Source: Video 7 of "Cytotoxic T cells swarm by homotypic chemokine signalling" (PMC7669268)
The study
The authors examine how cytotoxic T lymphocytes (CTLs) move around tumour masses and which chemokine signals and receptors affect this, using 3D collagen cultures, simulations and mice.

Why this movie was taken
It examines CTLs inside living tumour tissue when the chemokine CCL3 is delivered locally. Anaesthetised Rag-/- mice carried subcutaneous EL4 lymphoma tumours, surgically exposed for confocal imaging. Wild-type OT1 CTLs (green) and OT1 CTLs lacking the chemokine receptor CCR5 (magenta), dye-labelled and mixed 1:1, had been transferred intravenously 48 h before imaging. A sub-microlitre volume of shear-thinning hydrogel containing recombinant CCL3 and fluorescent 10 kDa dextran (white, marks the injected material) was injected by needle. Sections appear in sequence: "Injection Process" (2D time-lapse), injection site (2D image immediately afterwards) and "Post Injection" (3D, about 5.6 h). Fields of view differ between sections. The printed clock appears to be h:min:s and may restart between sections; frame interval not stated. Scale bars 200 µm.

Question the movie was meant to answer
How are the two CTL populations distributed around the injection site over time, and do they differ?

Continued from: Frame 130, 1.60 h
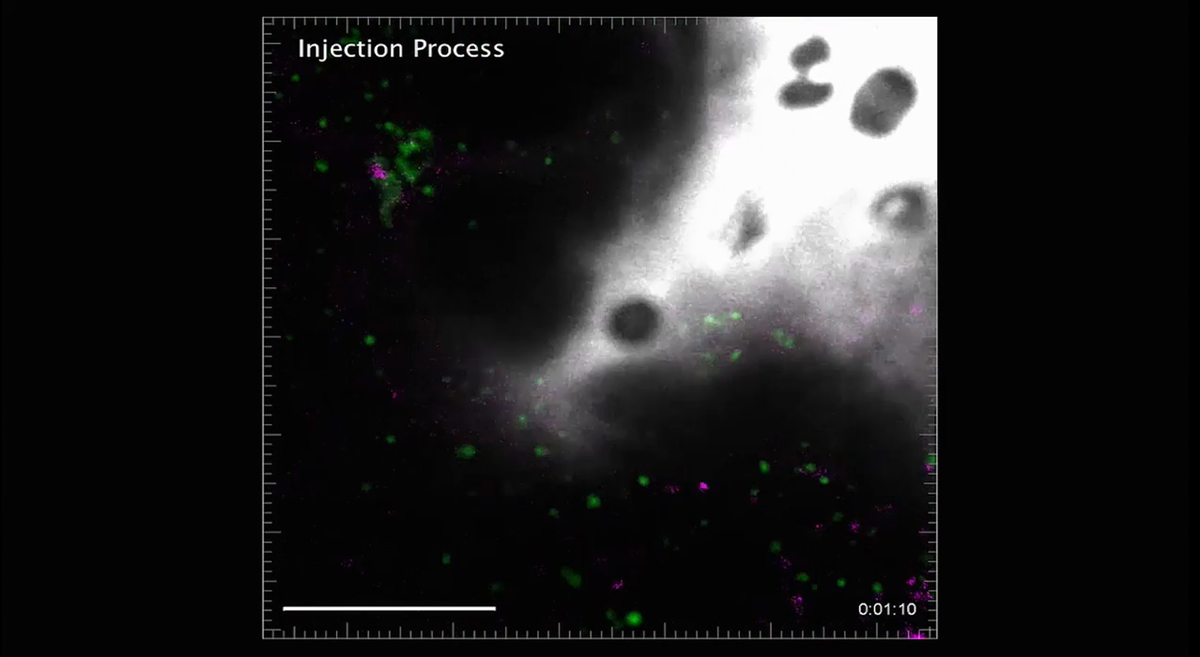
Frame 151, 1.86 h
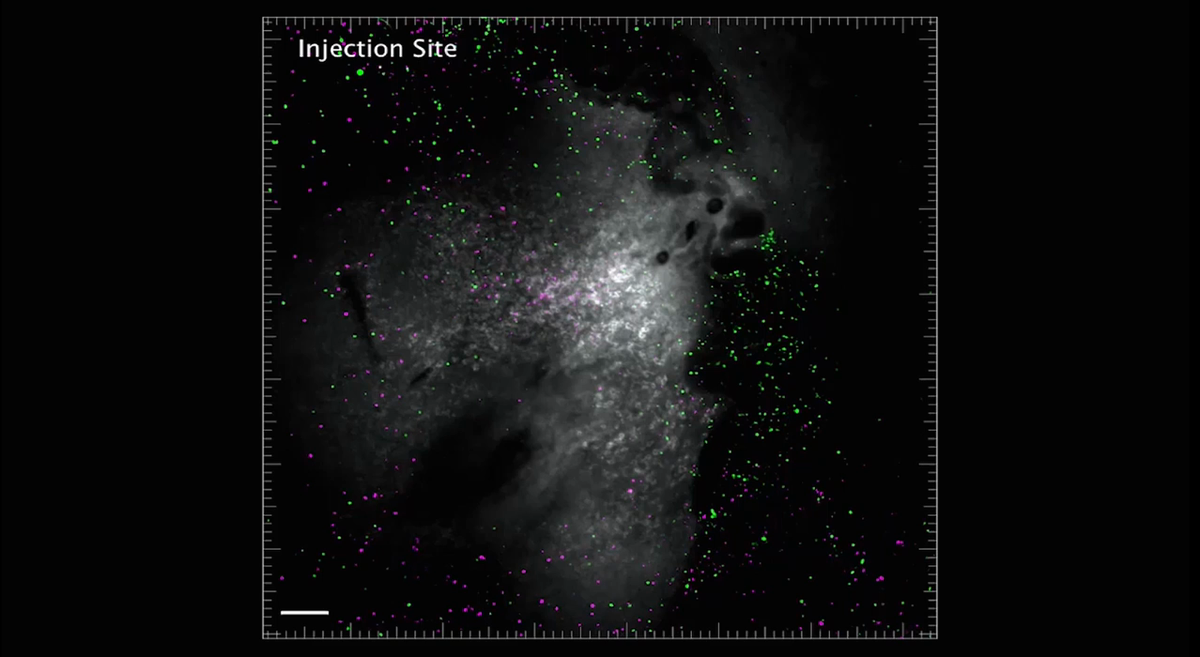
The tumour now holds its CCL3 depot, so this view gives the best spatial baseline for recruitment. In the last 10 s of the injection series, CTLs and rounded bodies barely moved while saturated dextran receded in its first 3 s step. The dark gap lengthened to roughly 125 µm and a fainter one opened, probably through gel redistribution or a focal change.

In the wider field, dextran spans about 2 mm, with a bright mottled core and a weaker, irregular halo. The mottling suggests gel threading between tumour cells, which pressure-driven spread along weak planes could produce; uptake by phagocytes seems less likely so soon.

Wild-type CTLs crowd beside one sharp deposit margin, where CCR5-deficient cells are sparse, while CCR5-deficient cells are commoner on the opposite side. Knockout-channel signal in the core may include bleed-through. Chemotaxis has had little time, so this imbalance probably reflects prior infiltration, displacement or masking. The earlier close field therefore under-represented CCR5-deficient cells; later changes must be judged against each population's starting distribution.

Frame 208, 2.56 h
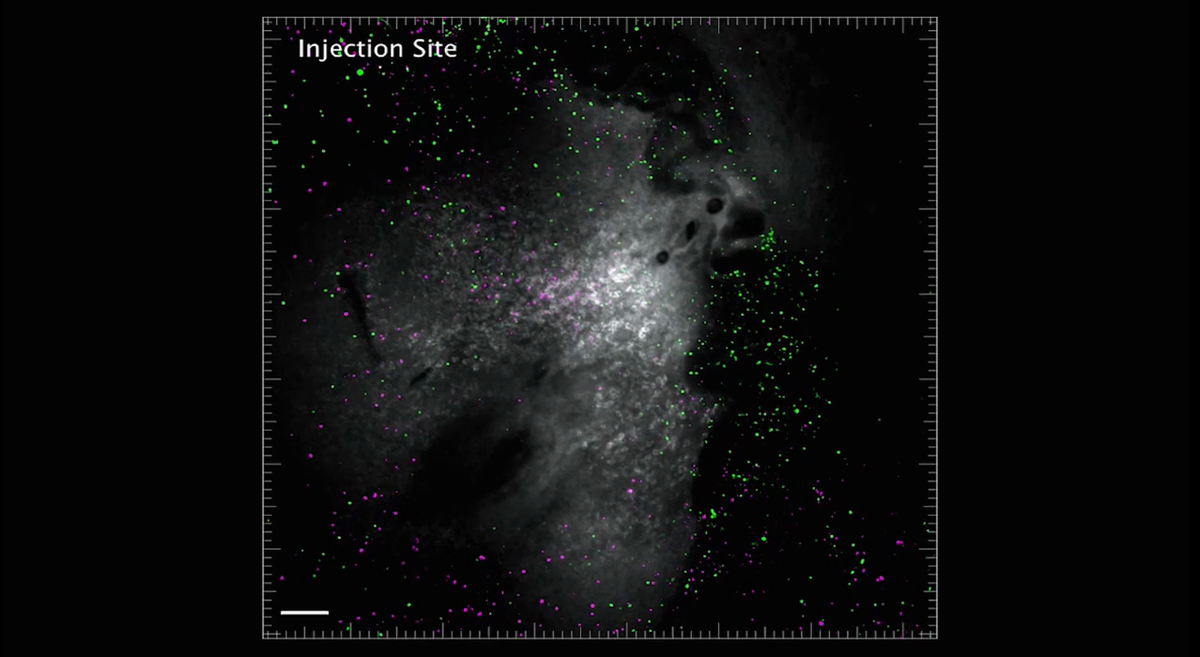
The tumour shows no biological change here: every CTL of either genotype, the dark bodies and the mottled dextran stay exactly in place. This is the single 2D image taken just after injection, held on screen, so little or no tissue time has passed. The stillness therefore doesn't mean that CTLs have stopped crawling, that the gel has stopped spreading or that CCL3 has failed to attract cells.

The held view does refine the baseline. Wild-type CTLs are not confined to the crowded margin; many also lie in the tissue beyond the deposit's upper edge, mixed with CCR5-deficient cells. Both genotypes thus already occupy tissue within a few hundred micrometres of the gel, so a later excess of wild-type cells nearby would suggest CCR5-dependent recruitment only if it exceeded this patchy starting pattern.

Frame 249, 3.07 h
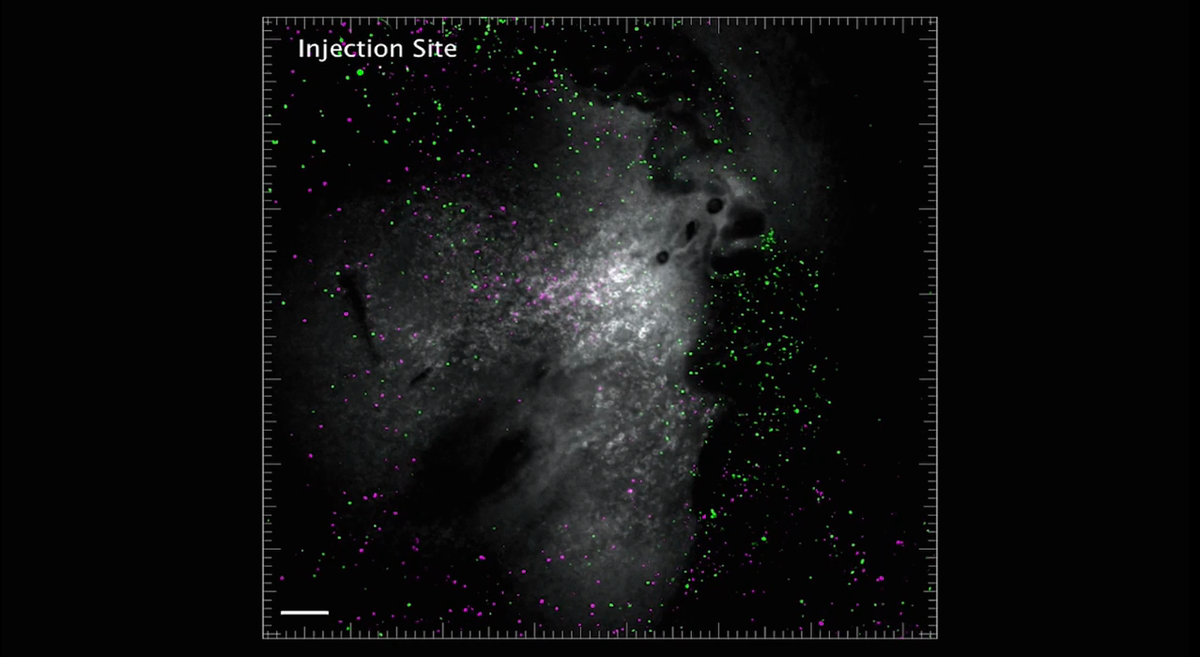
The tumour again shows no biological change: this is still the single image taken just after injection, so no tissue time has passed, and neither CTL movement nor CCL3 spread can be judged.

The held view does sharpen one caution about the baseline. Within the deposit, part of the knockout-channel signal forms irregular threads that follow the dextran mottling, whereas CCR5-deficient CTLs elsewhere are compact, separate dots. The threads are therefore doubtful as cells. Simple dextran bleed-through doesn't fully explain them either, because they are strongest beside the brightest dextran rather than within it. Dye from damaged cells, autofluorescent tissue or crowded CTLs blurred by scatter could contribute. Only the discrete dots should count as CCR5-deficient cells when the later distribution is compared with this one.

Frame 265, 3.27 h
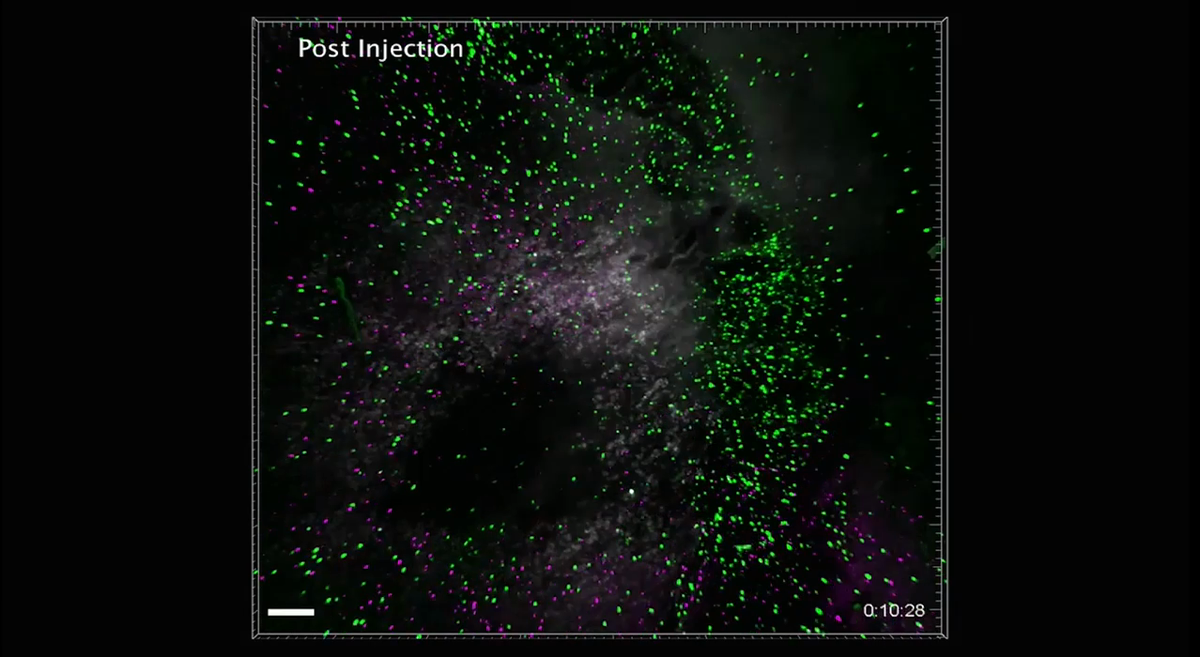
The tumour begins its post-injection period with wild-type CTLs already concentrated beside the CCL3 deposit. They form a dense band along its sharp margin at clock zero, with CCR5-deficient cells sparse there, and over the next 10 min the band persists without clear net inward movement. The sudden abundance compared with the 2D image mostly reflects added depth, not recruitment. Since T cells crawling at 10 µm/min could cover at most about 100 µm, any early chemotactic bias would still be subtle. The 3D view at clock zero therefore replaces the 2D image as the baseline for comparison.

Within those 10 min, the smooth dextran haze thins, especially around the dark bodies, while cell-scale mottling remains. Free 10 kDa dextran is probably diffusing or draining away, leaving gel trapped between cells or some taken up by them. CCL3 may linger differently. Knockout-channel haze in the core still follows the deposit, so discrete dots remain the safer count.

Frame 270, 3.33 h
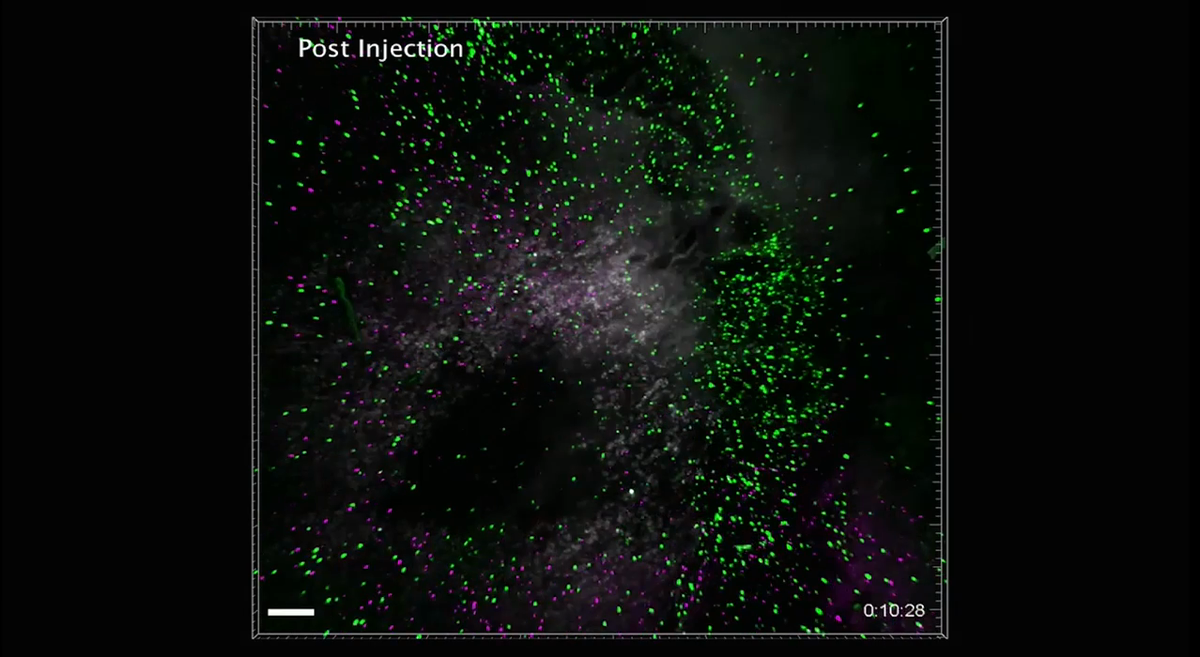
The tumour shows no biological change here, because the clock stays at 10 min 28 s and every CTL, dark body and patch of dextran keeps its place. This is one time point held on screen, so it can't tell us whether either genotype has paused, begun to crawl toward the gel or ignored CCL3.

The held view does qualify the knockout-channel signal. A diffuse haze also lies in the tissue beyond the lower end of the wild-type band, where dextran is scarce and discrete CCR5-deficient CTLs are present. Dextran bleed-through therefore can't explain all of this haze; scattered light from deeper labelled cells, dye released from damaged cells or tissue autofluorescence are possible sources. The CCR5-deficient CTLs there also show that these cells reached tissue near the wild-type band, so their sparsity within it is local and, this early, probably reflects prior infiltration or injection displacement rather than failed chemotaxis.

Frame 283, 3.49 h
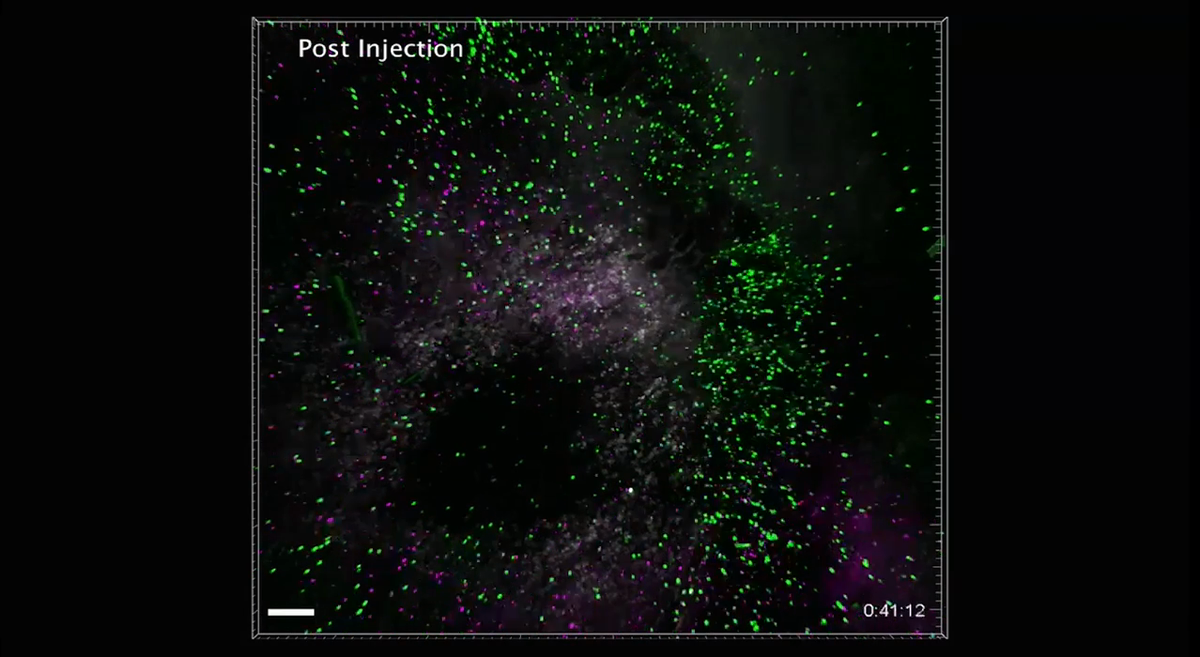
Wild-type CTLs begin to crowd at one point beside the CCL3 deposit, within the band they already occupied, but neither population has been drawn en masse into the gel. Over 31 min the bright fleck and outlying cells stay within about 10 µm, so the tissue is stable, yet the band's cells take up a new arrangement at each time point, as crawling cells would. Just below the dark bodies, wild-type cells go from covering roughly 28% to 39% of a patch about 140 µm across, while the band below thins. This could be the start of local gathering; the 10 min sampling prevents tracking.

Wild-type signal coincides with dextran in more small, pale dots within the mottled gel. A few CTLs may have entered, but overlap in depth, dextran uptake by other cells or channel mixing could look the same. Detected dots fall by about 17% for wild-type and 25% for CCR5-deficient cells, near and far, suggesting dye or detection loss and making a rising wild-type ratio unreliable.

Dextran haze halves beside the dark bodies while the core loses about a quarter, supporting loss of free dextran. Knockout-channel haze beyond the band's lower end instead strengthens, so it isn't dextran bleed-through.

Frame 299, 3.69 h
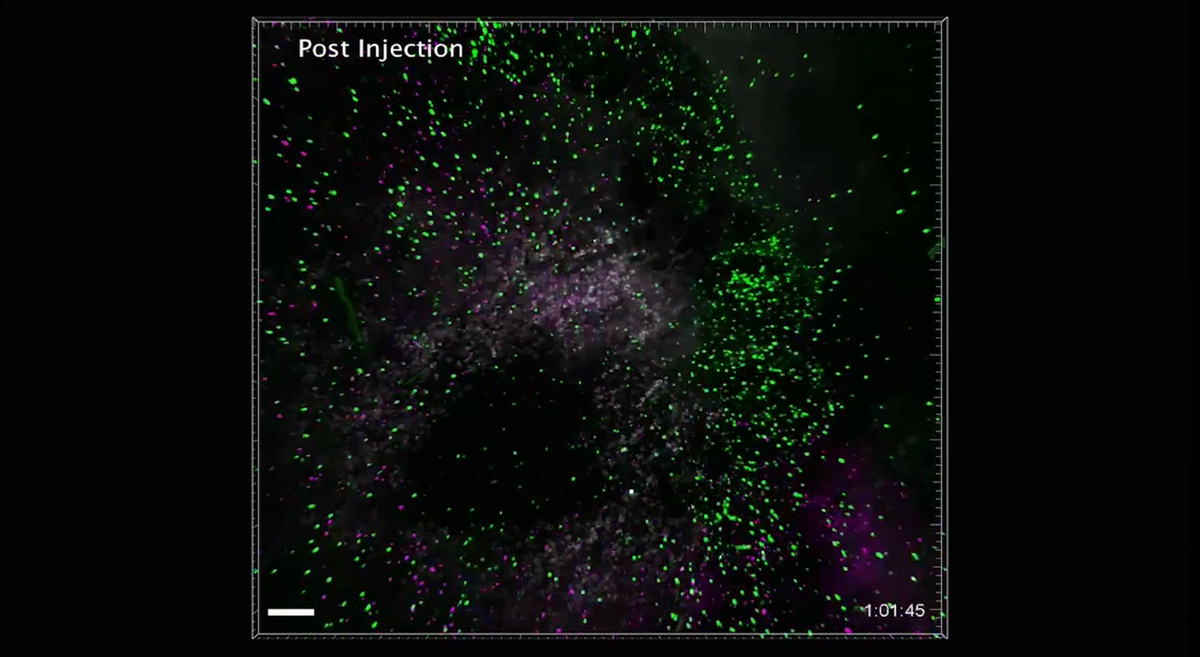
Wild-type CTLs are now gathering at one place beside the CCL3 deposit, although neither genotype collects in the dextran-rich core. By about 1 h, wild-type cells cover some 55% of the patch that is thickening just below the dark bodies, up from about 39% 20 min earlier, and form a small compact group. The rest of the band doesn't thicken and detected wild-type cells fall slightly overall, so better detection can't explain it. The bright fleck stays within about 10 µm and outlying cells barely move, so the cells are probably crawling together and being retained.

The attractant can't be read from this. CCL3 that has spread beyond the gel, chemokine from CTLs already there, or adhesion to local tissue structure could each hold cells at this point. Discrete CCR5-deficient dots are essentially absent from the group, but they were also rare in this stretch of the band from the start, so their absence isn't yet evidence for CCR5. Elsewhere their number is nearly steady, so the earlier fall isn't continuing strongly.

Dextran haze beside the dark bodies falls by more than half again while the mottled core loses only about a tenth, so free dextran is still leaving and retained gel persists.

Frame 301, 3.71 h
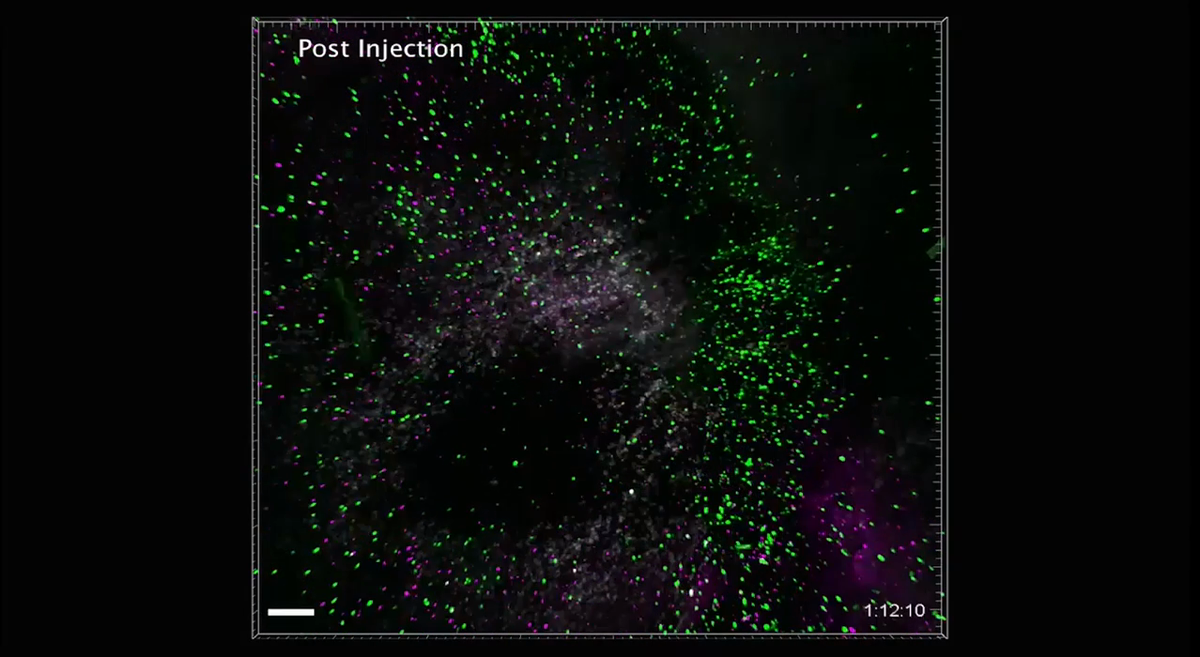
The wild-type group beside the CCL3 deposit persists as its cells, and CTLs elsewhere, keep rearranging. Over 10 min the dextran mottling, bright fleck and outlying cells stay within about 5 µm, while the pattern of wild-type cells in the band and on the deposit's far side changes almost completely. No regional shift improves the match between the two time points, so tissue slip isn't needed: individual CTLs are probably crawling in varied directions. Crawling at 4-10 µm/min would move each cell about 40-100 µm, too far to match cells reliably across the gap or to measure a bias toward the gel.

The group itself is no denser than before, and the dextran-rich core gains neither genotype. CCR5-deficient dots look clearer, but wild-type dots and dextran mottling sharpen in the same step, as they did at about 21 min, so this is a video-compression effect rather than arrival. The core nevertheless dims by a further tenth or more, so some dextran is probably still being lost. How much CCL3 remains active is unknown.

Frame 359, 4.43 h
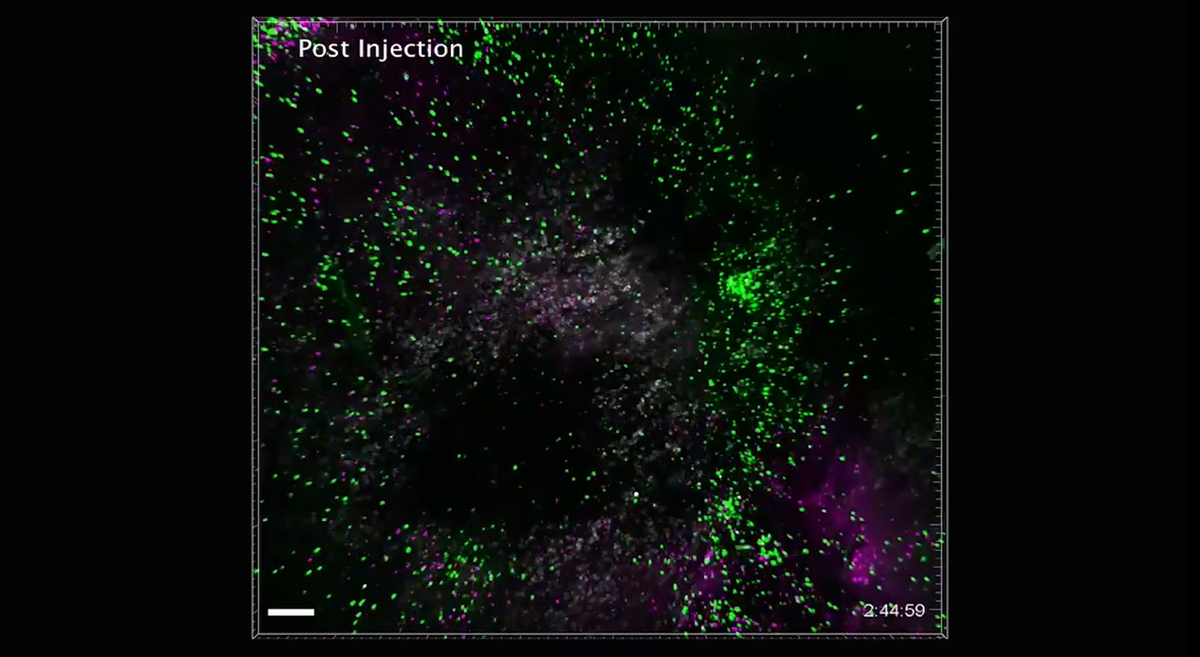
Wild-type CTLs condense into a dense knot beside the CCL3 deposit, not in its dextran-rich core. Over 93 min, they go from covering about half to nearly 90% of the patch where they had begun to gather, about 200 µm outside the bright dextran margin, in a knot roughly 140-170 µm wide. A second, smaller focus near the band's lower end is compact by about 1:43, tightest near 2:24, then splits into looser groups. The bright fleck moves only about 20 µm and outlying wild-type cells barely move, so crawling and retention explain this better than drift.

Wild-type cells also increase beyond the deposit: from about 50 to 75 along its far side, and from about 20 to 35 in a loose patch across the dextran-poor zone. In that patch CCR5-deficient dots were at least as common beforehand, yet don't increase. This favours a genotype difference that the unequal start can't explain, though CCR5-deficient dots are also harder to detect.

The knot contains almost no CCR5-deficient dots. CTLs that recognise antigen release CCL3 and CCL4 (PMC8442869), which could amplify gathering, but whether this EL4 tumour carries OT1's antigen isn't stated. Gel-derived CCL3 trapped in matrix, or adhesion, remain possible.

